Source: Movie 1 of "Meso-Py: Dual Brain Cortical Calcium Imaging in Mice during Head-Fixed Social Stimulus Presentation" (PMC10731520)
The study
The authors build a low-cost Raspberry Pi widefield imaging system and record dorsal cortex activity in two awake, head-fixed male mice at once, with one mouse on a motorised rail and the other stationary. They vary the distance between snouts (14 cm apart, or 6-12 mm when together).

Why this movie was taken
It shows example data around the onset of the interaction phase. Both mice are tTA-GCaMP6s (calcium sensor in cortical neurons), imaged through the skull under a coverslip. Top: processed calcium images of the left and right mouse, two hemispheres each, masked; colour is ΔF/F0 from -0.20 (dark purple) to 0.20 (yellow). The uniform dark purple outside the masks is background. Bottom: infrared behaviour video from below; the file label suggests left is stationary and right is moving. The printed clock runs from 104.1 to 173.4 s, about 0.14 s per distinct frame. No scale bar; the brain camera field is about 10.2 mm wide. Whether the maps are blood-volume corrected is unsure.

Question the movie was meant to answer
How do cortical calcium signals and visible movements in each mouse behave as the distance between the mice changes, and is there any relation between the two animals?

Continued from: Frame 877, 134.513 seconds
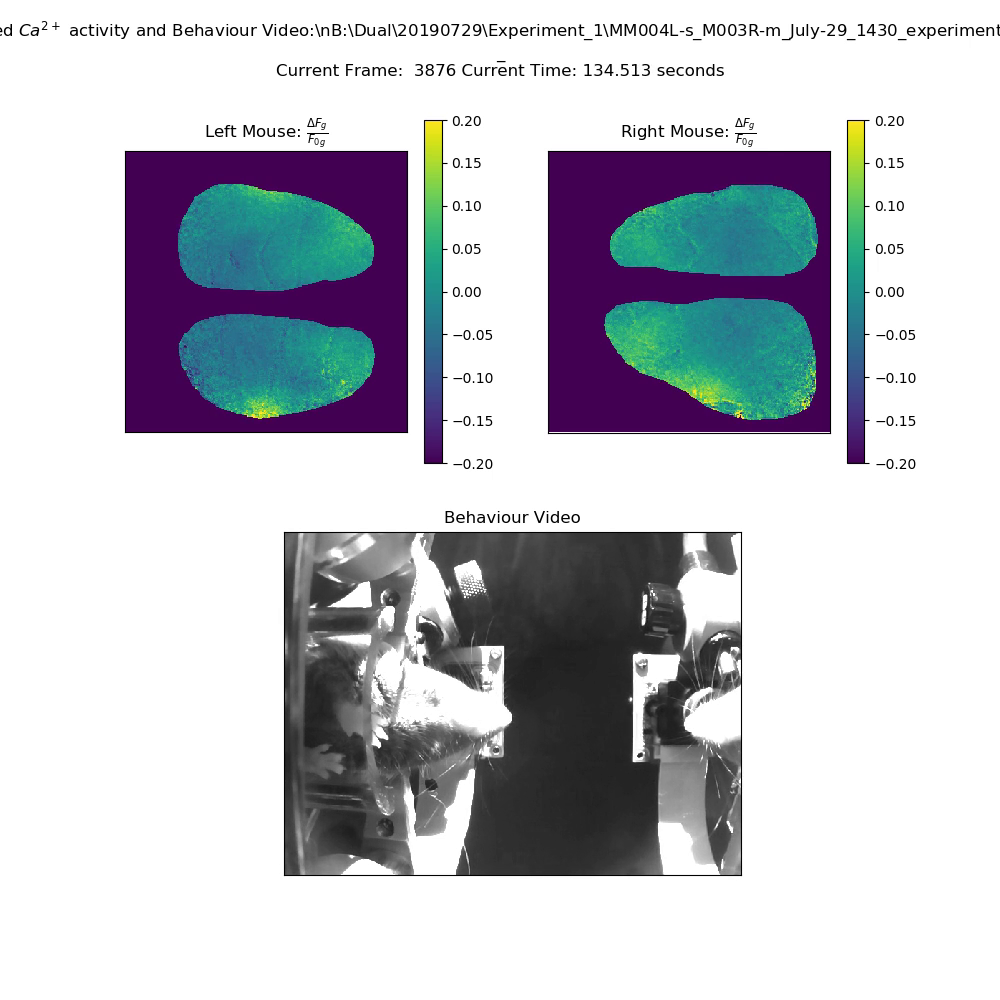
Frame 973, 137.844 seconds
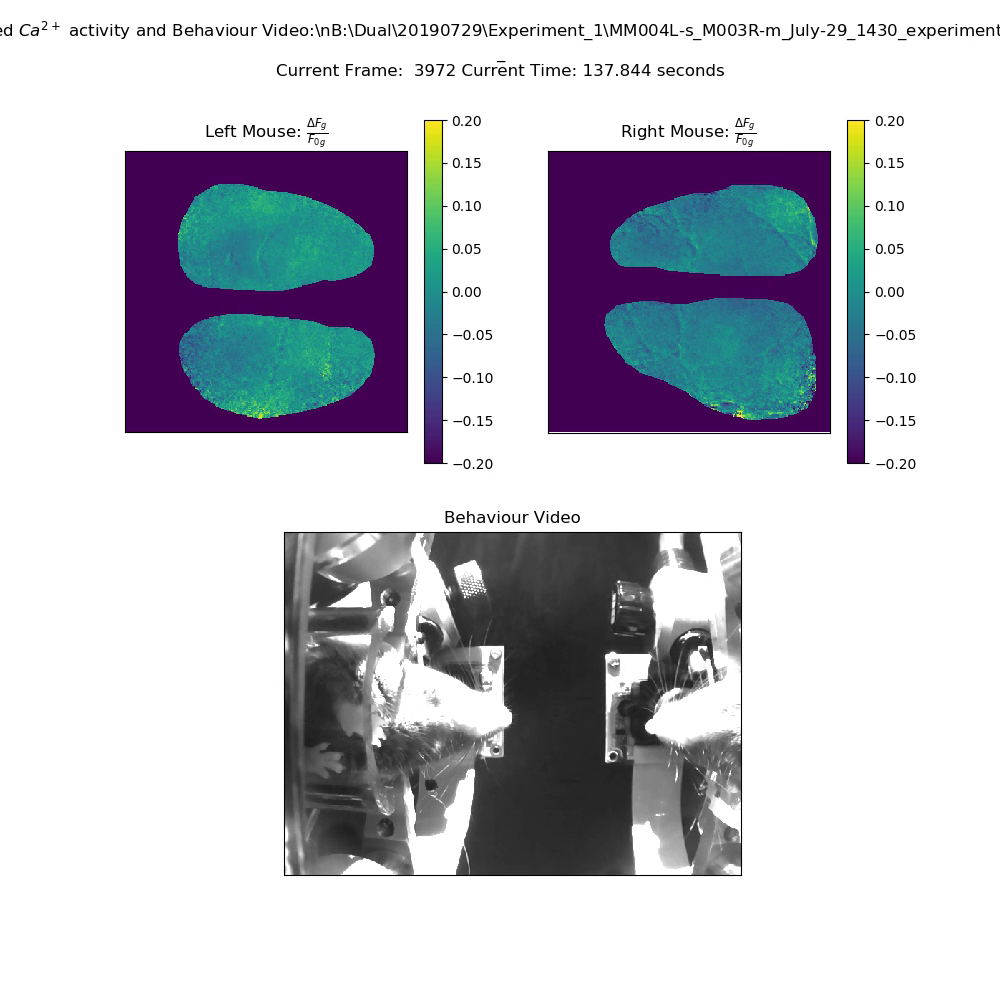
Both mice keep producing brief frontal-lateral activations, but these only partly align. The stationary mouse interrupts its rest with a small twitch at 135.1-135.6 s, when facial fur, whiskers and forepaws shift briefly; its posterior-medial cortex, low until then, rises toward baseline and sinks again, while frontal cortex hardly changes. The partner's frontal-lateral cortex peaks at about the same time, near 135.4 s.

The stationary mouse's cortex then falls broadly below baseline by 136.2 s, while the partner's frontal and lateral cortex stays relatively high. The partner's frontal signal drops by 136.7 s, both animals rise again frontally near 137.3 s, and both lose most of the pattern by 137.8 s. The partner's frontal cortex ends below baseline, with a posterior-lateral area in one hemisphere left relatively high.

During the frontal rise near 137.3 s the stationary mouse's paws, face and whiskers are almost motionless. Neither limb movement nor whisking is therefore a good explanation for it; sniffing, licking or spontaneous activity of face and motor cortex at rest remain possible, with GCaMP6s decay setting part of each fall. The partner keeps advancing, but no whiskers visibly cross the gap, so touch is unlikely. The mismatch near 136.2 s weakens the idea of tight coupling; shared smell, sight or rail noise, or chance overlap, remain possible.

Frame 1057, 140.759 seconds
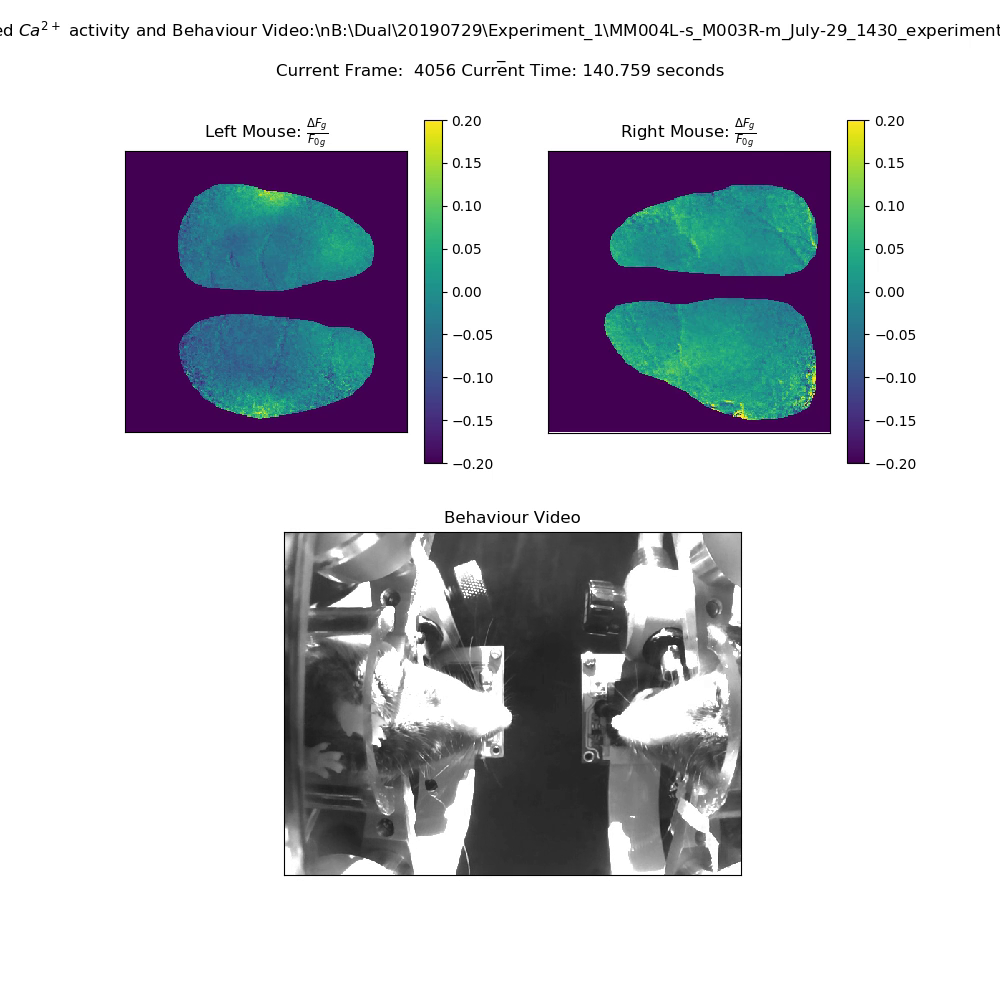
The stationary mouse's frontal and lateral activations separate in time, so they are probably two cortical systems rather than one pattern. A mid-lateral patch strengthens in one hemisphere by 138.3 s and is clear in both by 138.8 s. Activity then shifts to frontolateral cortex, strongest at 140.2 s while posterior-medial cortex sinks below baseline, and by 140.8 s the mid-lateral patches are back, with weaker frontal activity. Whisker or face somatosensory cortex and orofacial motor cortex are likely sites; nearby auditory cortex is an alternative.

What drives them is less clear. The forepaws stay still, and the whiskers are almost motionless when the first lateral patches form, with only slight shifts near 139.5-140.4 s, so overt whisking is not required. Sound or vibration from the rail, unseen sniffing or licking, or spontaneous resting activity are better candidates.

The partner's cortex starts low, then rises frontally from about 139.8 s and more broadly by 140.8 s, when vessel-shaped lines suggest some haemodynamic or motion contribution. Both mice are thus frontally active near 140.2 s, but then diverge: the stationary mouse's central cortex stays low as the partner's rises. The gap keeps narrowing without visible whisker contact, so touch remains an unlikely explanation.

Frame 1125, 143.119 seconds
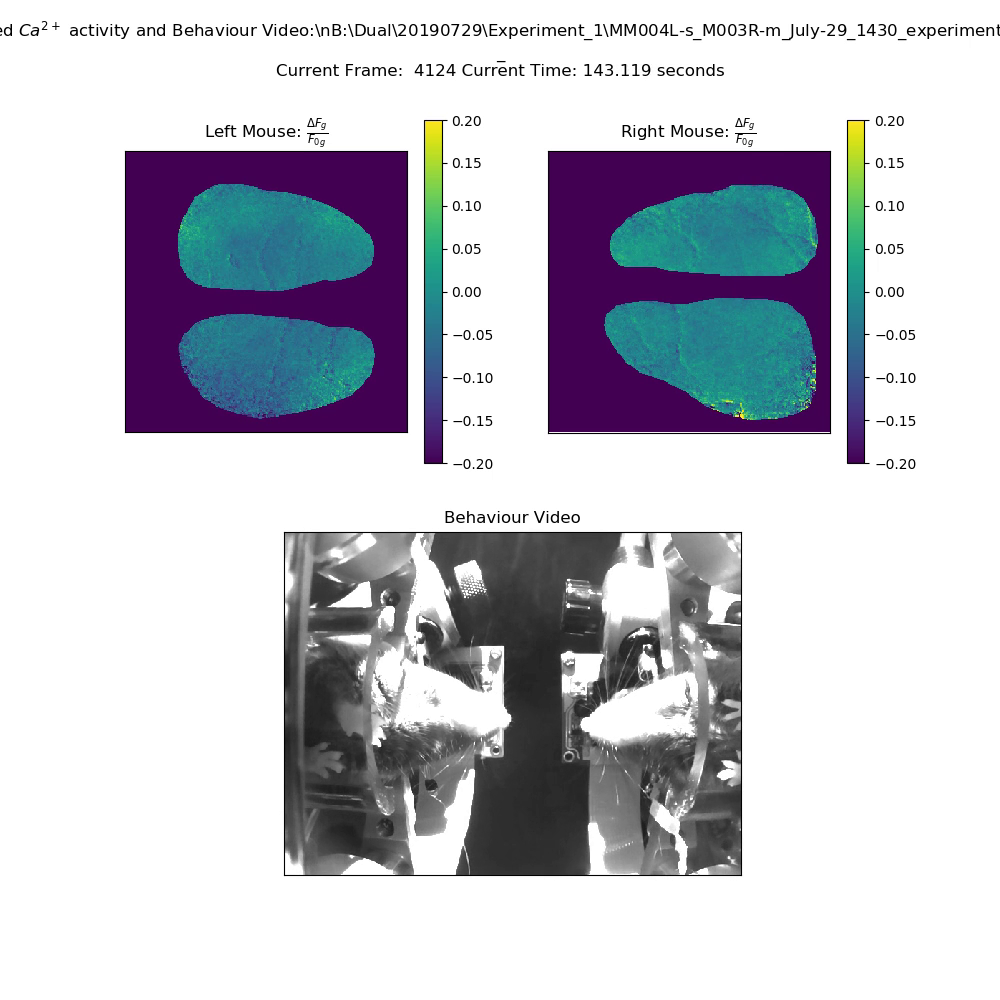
Both cortices quieten as the snouts come closer, so proximity alone is not driving a steady build-up of activity. In the stationary mouse, the paired mid-lateral patches persist until about 141.2 s, then fade by 141.6 s, and the frontal elevation weakens. Falling activity in whisker or face cortex, followed by GCaMP6s decay, would fit this time course. Its forepaws stay still. The uneven remnants at 143.1 s, posterior in one hemisphere and grainy frontolateral in the other, lack a clear bilateral pattern and are weak evidence for a new neuronal event.

The partner's broad rise also collapses by 141.6 s, dips slightly below baseline around 141.9-142.3 s, then returns near zero. Its whiskers are now clearly fanned out and its forepaws have come into view, but neither shows a large movement, and an extended whisker posture need not mean vigorous whisking. The joint decline could reflect lower arousal in both mice or separate bouts ending together; the remaining gap still shows no whisker contact.

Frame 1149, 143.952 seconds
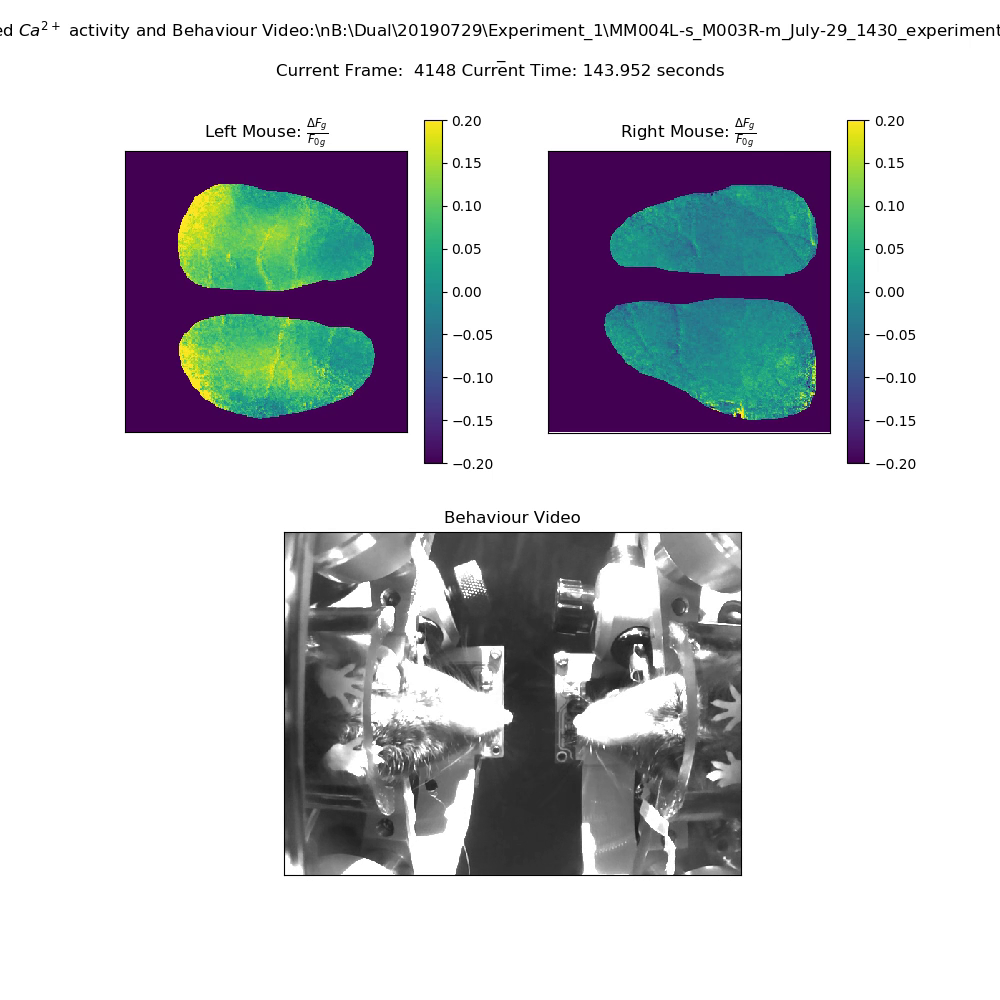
The stationary mouse breaks the quiet with another vigorous movement, and its cortex again activates across both hemispheres. The movement starts at the face: at 143.4 s its whiskers sweep forward into the gap and its facial fur shifts while the forepaws have barely moved, and posterior and central cortex rises in the same frame. The early rise is thus already accompanied by movement. At 143.5 s the forepaws sweep into a blur and the signal jumps, strongest along vessels and at the posterior end. The vessel pattern again suggests brain shift or altered blood volume during straining.

By 143.95 s the paws are splayed on either side behind the head. The vessel lines have softened while filled central patches persist, as expected if limb and trunk sensorimotor neurons fired and GCaMP6s is still reporting it. The posterior high could include arousal-related visual or retrosplenial activity, but motion or blood-volume change remains possible. The frontal poles rise least, unlike in the frontal-lateral activations at rest.

The partner's cortex stays low and its paws show no comparable movement, so it has not joined the event. Its whiskers, sharply visible until 143.8 s, first blur at 143.95 s, about half a second after its neighbour began to move, so it may be starting to whisk. No whisker contact is resolved, although the shrinking gap makes touch harder to exclude.

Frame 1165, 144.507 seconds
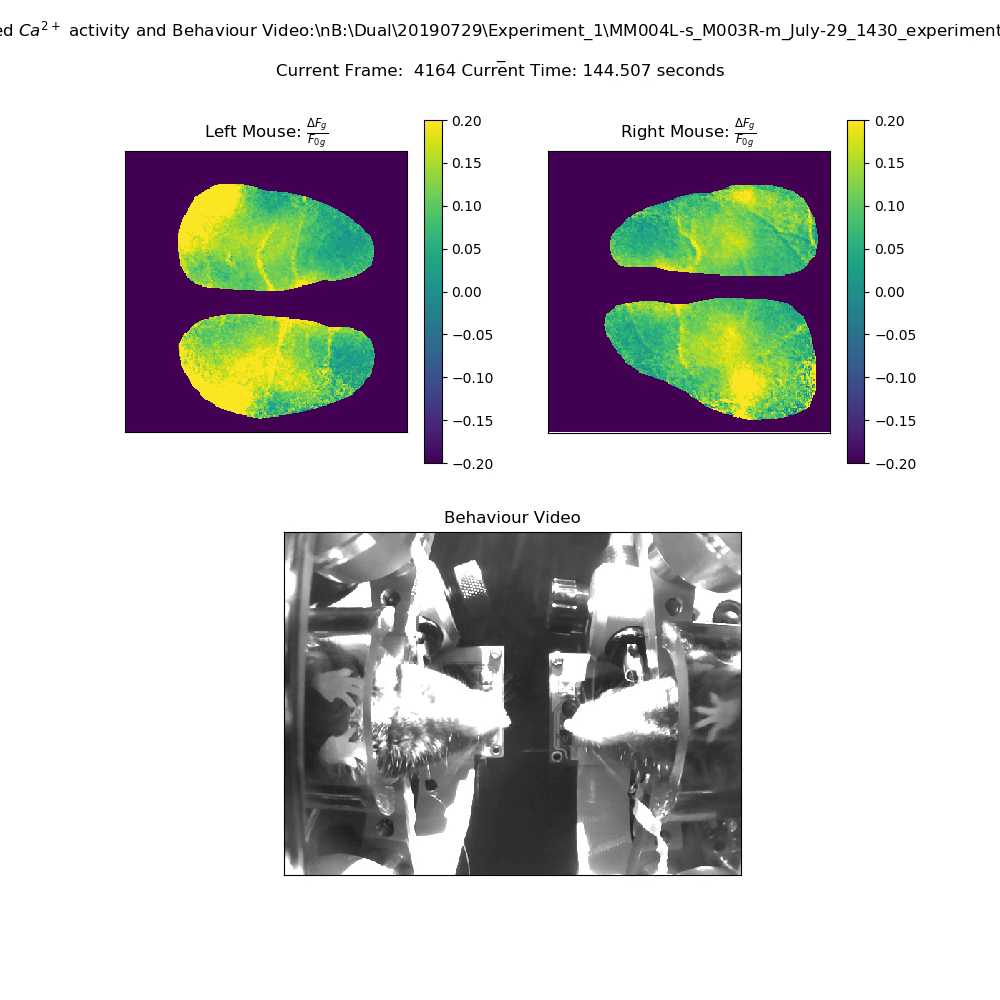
The partner's cortex now activates strongly too, about 0.8 s after the stationary mouse began to move. Its behaviour changes first: its whiskers, blurred since 143.95 s, stay blurred, and one forepaw leaves view by about 144.4 s. The cortex follows, with a lateral patch emerging in one hemisphere at 144.2 s and lateral and central highs in both hemispheres by 144.5 s, while frontal cortex rises less. These sites fit whisker or face and limb-trunk somatosensory cortex, so feedback from its own whisking and limb movement is the likeliest driver. Bright vessels again suggest some brain motion or blood-volume change.

What set the partner moving is open. Whisker-like arcs from the stationary mouse's snout reach most of the way across the gap at 144.4 s, making whisker contact plausible, but none is resolved touching the partner, and its whisking and cortical rise had already begun. Sound, smell, sight or rail vibration linked to the neighbour's movement, or independent arousal, are alternatives.

The stationary mouse's posterior cortex intensifies to the top of the scale and spreads laterally although its paws remain splayed. Continued whisking, arousal and slow GCaMP6s kinetics could explain this.

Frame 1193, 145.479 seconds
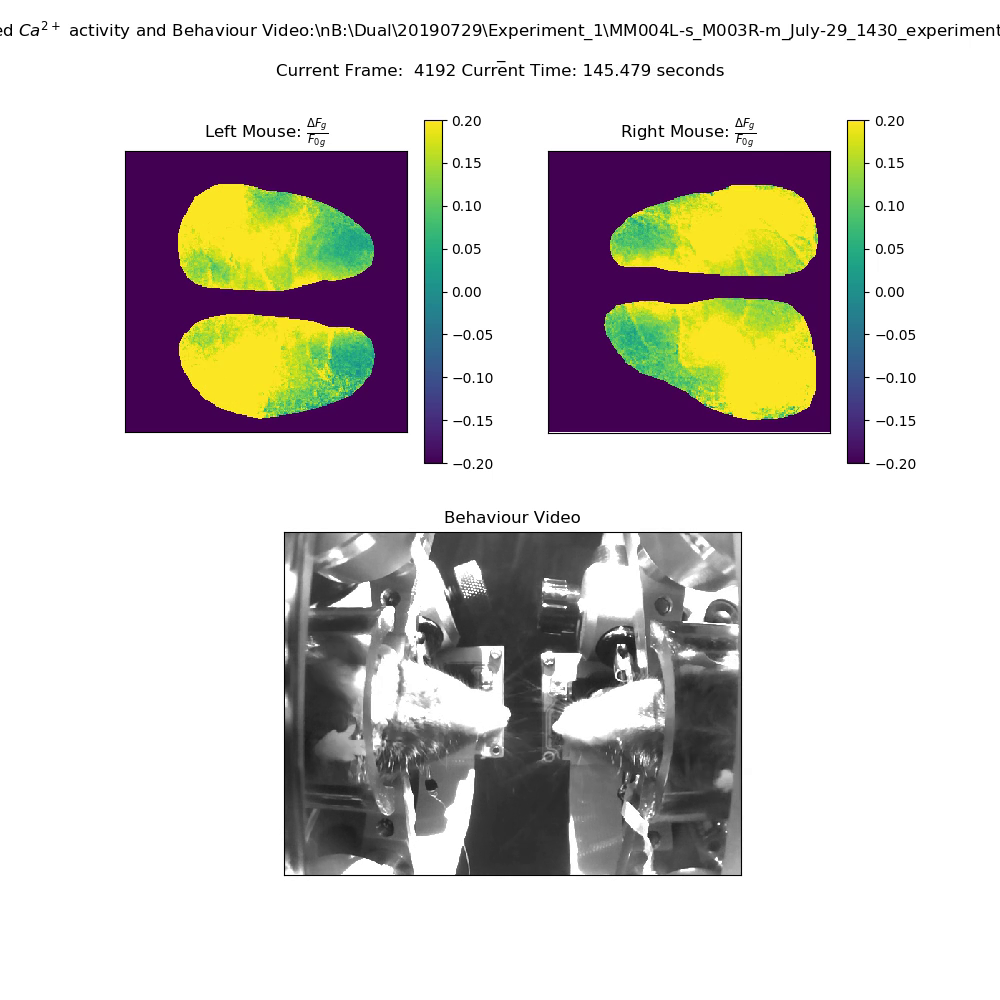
Both mice now reach near-maximal cortical activation together, while each is moving. The stationary mouse's forepaws repeatedly blur, lift onto the head and splay, and its high signal spreads from posterior through central cortex of both hemispheres. Limb and trunk feedback plus arousal, with GCaMP6s summing over successive movements, could sustain this rise.

The partner's central and lateral highs change little between about 144.7 and 145.0 s, then expand steeply between 145.2 and 145.5 s to fill most central and posterior cortex. Its remaining visible forepaw leaves view by 144.8 s and a blurred paw reappears at 145.3 s, so its own limb movement probably contributes. Both frontal poles stay lower, unlike in the frontal-lateral activations at rest. Filled areas favour neuronal activity, but blood-volume changes may add, and saturation hides the true peaks.

Whiskers from both snouts now sweep through the narrowed gap and overlap in this view by 145.5 s. The view is flat, so they may pass at different depths, and touch is probable rather than shown. The partner's lag fits arousal by the other's movement or by touch, but rail noise could also have aroused both.

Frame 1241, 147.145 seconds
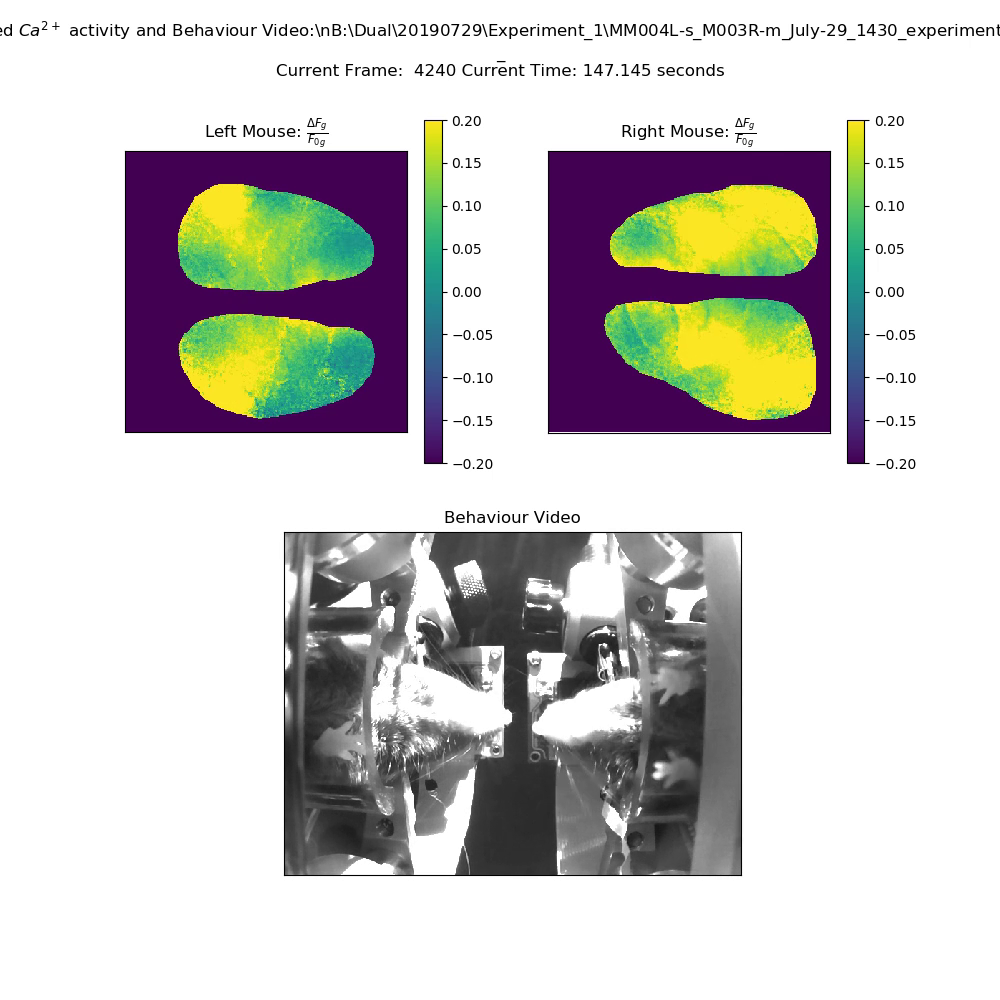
The two cortices separate again as the stationary mouse settles and its partner keeps moving. In the stationary mouse, activation stays near maximal until about 146.3 s while one forepaw splays and then withdraws from view. The other forepaw stays largely in place. The signal then falls over central cortex and retreats to posterior-lateral patches in both hemispheres by 147.1 s. Limb and trunk neurons probably quieten first, with GCaMP6s decay slowing the visible fall. The patches could be visual, auditory or posterior whisker cortex still driven by the partner's approach, or a slower blood-volume change.

The partner's forepaws reposition repeatedly: one reappears by 146.0 s, and the other blurs near 146.9 s before both splay. Its central and lateral cortex stays saturated, with only medial-posterior areas receding, consistent with continuing limb feedback and arousal. Each cortex thus follows its own animal's movement, even though the bursts overlapped. The snouts are much closer, but whisker contact remains plausible rather than resolved.

